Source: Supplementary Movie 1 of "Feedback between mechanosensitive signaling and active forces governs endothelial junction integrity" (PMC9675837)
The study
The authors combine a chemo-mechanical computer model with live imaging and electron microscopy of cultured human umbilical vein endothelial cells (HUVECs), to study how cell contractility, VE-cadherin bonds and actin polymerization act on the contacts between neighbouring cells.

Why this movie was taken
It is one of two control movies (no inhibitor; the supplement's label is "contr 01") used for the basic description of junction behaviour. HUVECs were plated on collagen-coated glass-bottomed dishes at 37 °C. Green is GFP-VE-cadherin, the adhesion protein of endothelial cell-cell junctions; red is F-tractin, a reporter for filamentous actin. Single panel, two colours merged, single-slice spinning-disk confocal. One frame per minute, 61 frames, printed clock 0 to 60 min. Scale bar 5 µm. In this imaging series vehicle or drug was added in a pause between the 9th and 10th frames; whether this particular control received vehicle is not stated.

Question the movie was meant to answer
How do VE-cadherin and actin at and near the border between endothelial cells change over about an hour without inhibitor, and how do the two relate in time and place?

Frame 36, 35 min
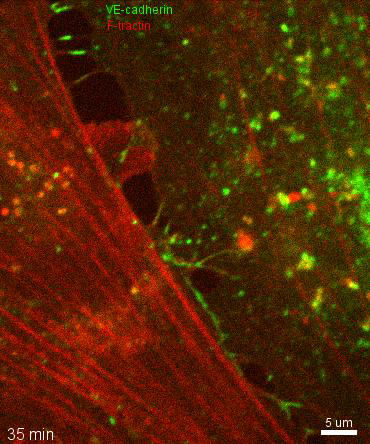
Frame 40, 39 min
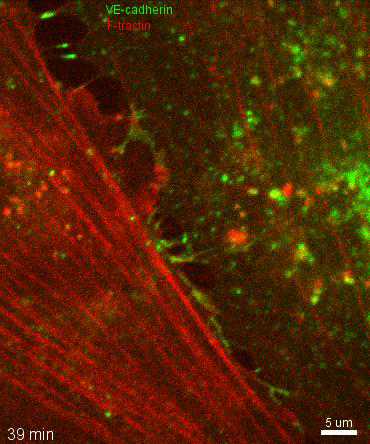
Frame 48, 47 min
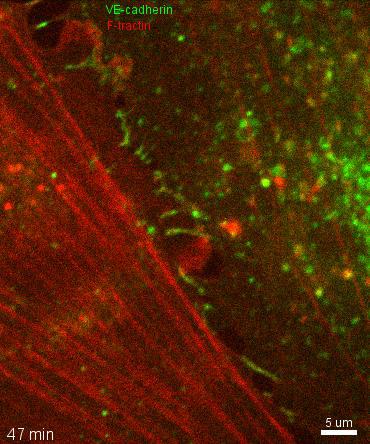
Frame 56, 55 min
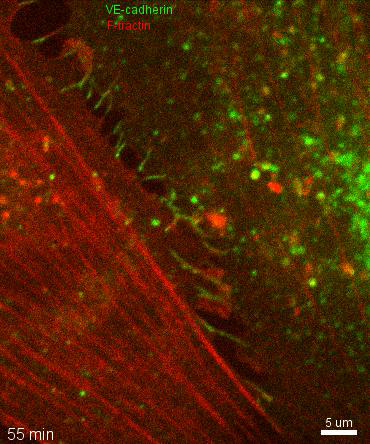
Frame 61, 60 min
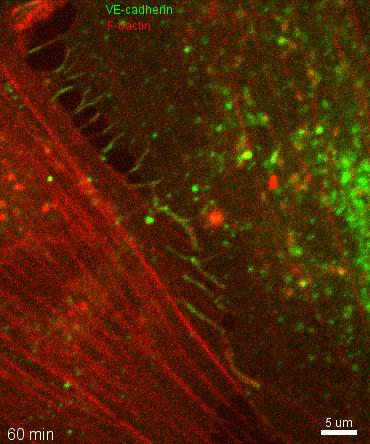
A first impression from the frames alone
Repair protrusions seem to spread along the border from one origin, like a slow two-way wave. Seen: the first repair F-actin starts at one attachment at 32 min. Protrusive actin then appears in order toward the lower end: lower gap (37-39 min), small gap (42-44), tether gap (46-51), among the lower strands (53-57), lower end (58). In the other direction it reaches the upper gap (39-42), the top gap (45-49) and the top gap again (58-60). Toward the lower end this is about 30 µm in about 25 min, so roughly 1 µm/min, slower than the advance of a single rim (2-4 µm/min). Repair order follows distance from the origin better than gap age: the top opening formed before the gap below the node but was filled at about the same time or later. Known: Rac/Arp2/3 actin can behave as an excitable, laterally travelling system. Inference: sideways activation, rather than independent sensing of each gap, may set the repair sequence. It would mean that restoring one contact triggers repair of the next.

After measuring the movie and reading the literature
Gap-sealing actin travels along a cell border
In one of two untreated movies, an actin-rich sheet began at a surviving attachment between two blood-vessel cells, split in two and moved both ways along their border for about 25 minutes, sealing gaps as it passed; what drives it along is untested.

Endothelial cells close gaps at their borders by pushing out thin actin-rich sheets. Does each gap start its own sheet, or does one protrusive event run along the border? The cause cannot be tested here: there is no Rac or Arp2/3 reporter and no photoactivation, and the two-way event was seen once, in 1 of 2 control movies.

What is seen is clear. On the straightened border, protrusive actin outside the left cell's edge draws an inverted V in position and time. It starts at 32 min at the attachment surviving between two large gaps, splits by 36 min, and its arms diverge until about 49 min upwards and 57 min downwards, at about 1.4 and 1.2 µm/min. Image drift is too small to matter.

Does order follow position or gap age? In the upper arm onset follows distance (0.99) far better than opening time (0.37), with delays of 6-29 min. In the lower arm gaps also opened roughly in that order, so distance (1.00) and opening (0.78; 0.97 in large-gap bins) cannot be separated. The independent argument there is that the front, at 41-42, 45-46 and 51-55 min, enters almost no former gap (0-0.16 of its pixels), though its signal nearly vanishes at 54 min. So gap filling alone does not account for it, and regained contact is unlikely to be the required trigger.

The second control gives partial support: one front moves about 8 µm in 4 min beside a VE-cadherin line, then stops, and it starts near the medium-addition pause. At 55-57 min separate bursts arise almost together, against a single origin. With CK-666 (2 movies) I saw no narrow travelling front, though a slow broad protrusion grew in one; with Y-27632 (2 movies) protrusions were scattered. These were judged by eye.

The paper shows protrusions restoring contact and plots their area in time normalised per gap, for controls and drugs (Figs 1, 5), which hides sequence between gaps. It describes separation propagating along borders, but in what I read no travelling repair. The nearest work I opened, on junction-associated lamellipodia, describes locally restricted closure over 1-5 µm. Travelling actin or Rho-GTPase waves are known elsewhere (listings). What is left as new is one protrusive zone travelling about 28 µm along an endothelial border past several gaps.

Sideways spread of one lamellipodial edge is well supported for this event. Whether it is an excitable wave, mechanical sideways growth, or follows a shared tension change is open. Needed: kymographs of many borders, a Rac or WAVE reporter, and photoactivation at one attachment.

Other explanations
1. Each gap sensed separately at a roughly fixed delay: rejected for the upper arm (opening 0.37, delay 6-29 min). In the lower arm opening and distance correlate (0.80), so opening order could contribute there; spatial continuity and low gap occupancy speak against it as the sole cause. About 10% for the whole V.
2. Sideways growth or zippering of one sheet from gap corners: fits flanks in gaps and stalls at tethers; does not readily explain fading behind the edge or near gap-free stretches. About 40%.
3. A tension or contraction change spreading along the border that both opens gaps in order and later permits protrusion: fits the lower arm's confounding. About 15%.
4. Drift, focus, display artefact or neighbour's protrusion: drift too small; actin joins the strongly labelled left cell. Under 3%.
5. Vehicle or medium change: the V starts about 23 min after the pause; unlikely. The Movie 2 front starts at the pause (9-10 min) and could be handling-induced.

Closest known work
Nearest opened: PMC7815704 (JAIL review; keyword passages): the same kind of structure; low local VE-cadherin triggers Rac/WAVE/Arp2/3 protrusions that close gaps, described as locally restricted (1-5 µm). Left as new: one such protrusive zone travelling about 28 µm along a border past several gaps, n = 1.
PMC4320108 (passages): HUVEC lamellipodia fill a gap after thrombin; protrusion distance and speed per lamellipodium; no sideways travel in passages read.
PMC5738342 (passages): JAIL close small gaps; 'wave-like junction remodelling', apparently curved junction shape.
PMC12454053 (passages): gap/JAIL cycling under TNF-alpha, local.
Listings only, not opened: PMC7380942 (propagating RhoGTPase waves in migrating cells), PMC3206032 (ventral F-actin waves), PMC6119192 (junction-based lamellipodia in vivo), PMC8185649 (WAVE at saddle curvature; expanding lamellipodia and sealing of transcellular holes).

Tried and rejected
Fixed delay: rejected for the upper arm, not cleanly for the lower; my first pooled analysis hid this. Drift: too small. Automatic bundle finding failed before about 30 min, so edges were set by hand; upper-border red before 23 min in the kymograph is bundle inside the band. Peak tracking failed in 1-3 frames at three of four thresholds. Movie 2 as a two-way repeat: rejected. Searches found no travelling endothelial repair front, but cover titles and abstracts of open papers only; the original JAIL paper (Abu Taha 2014) was not read.

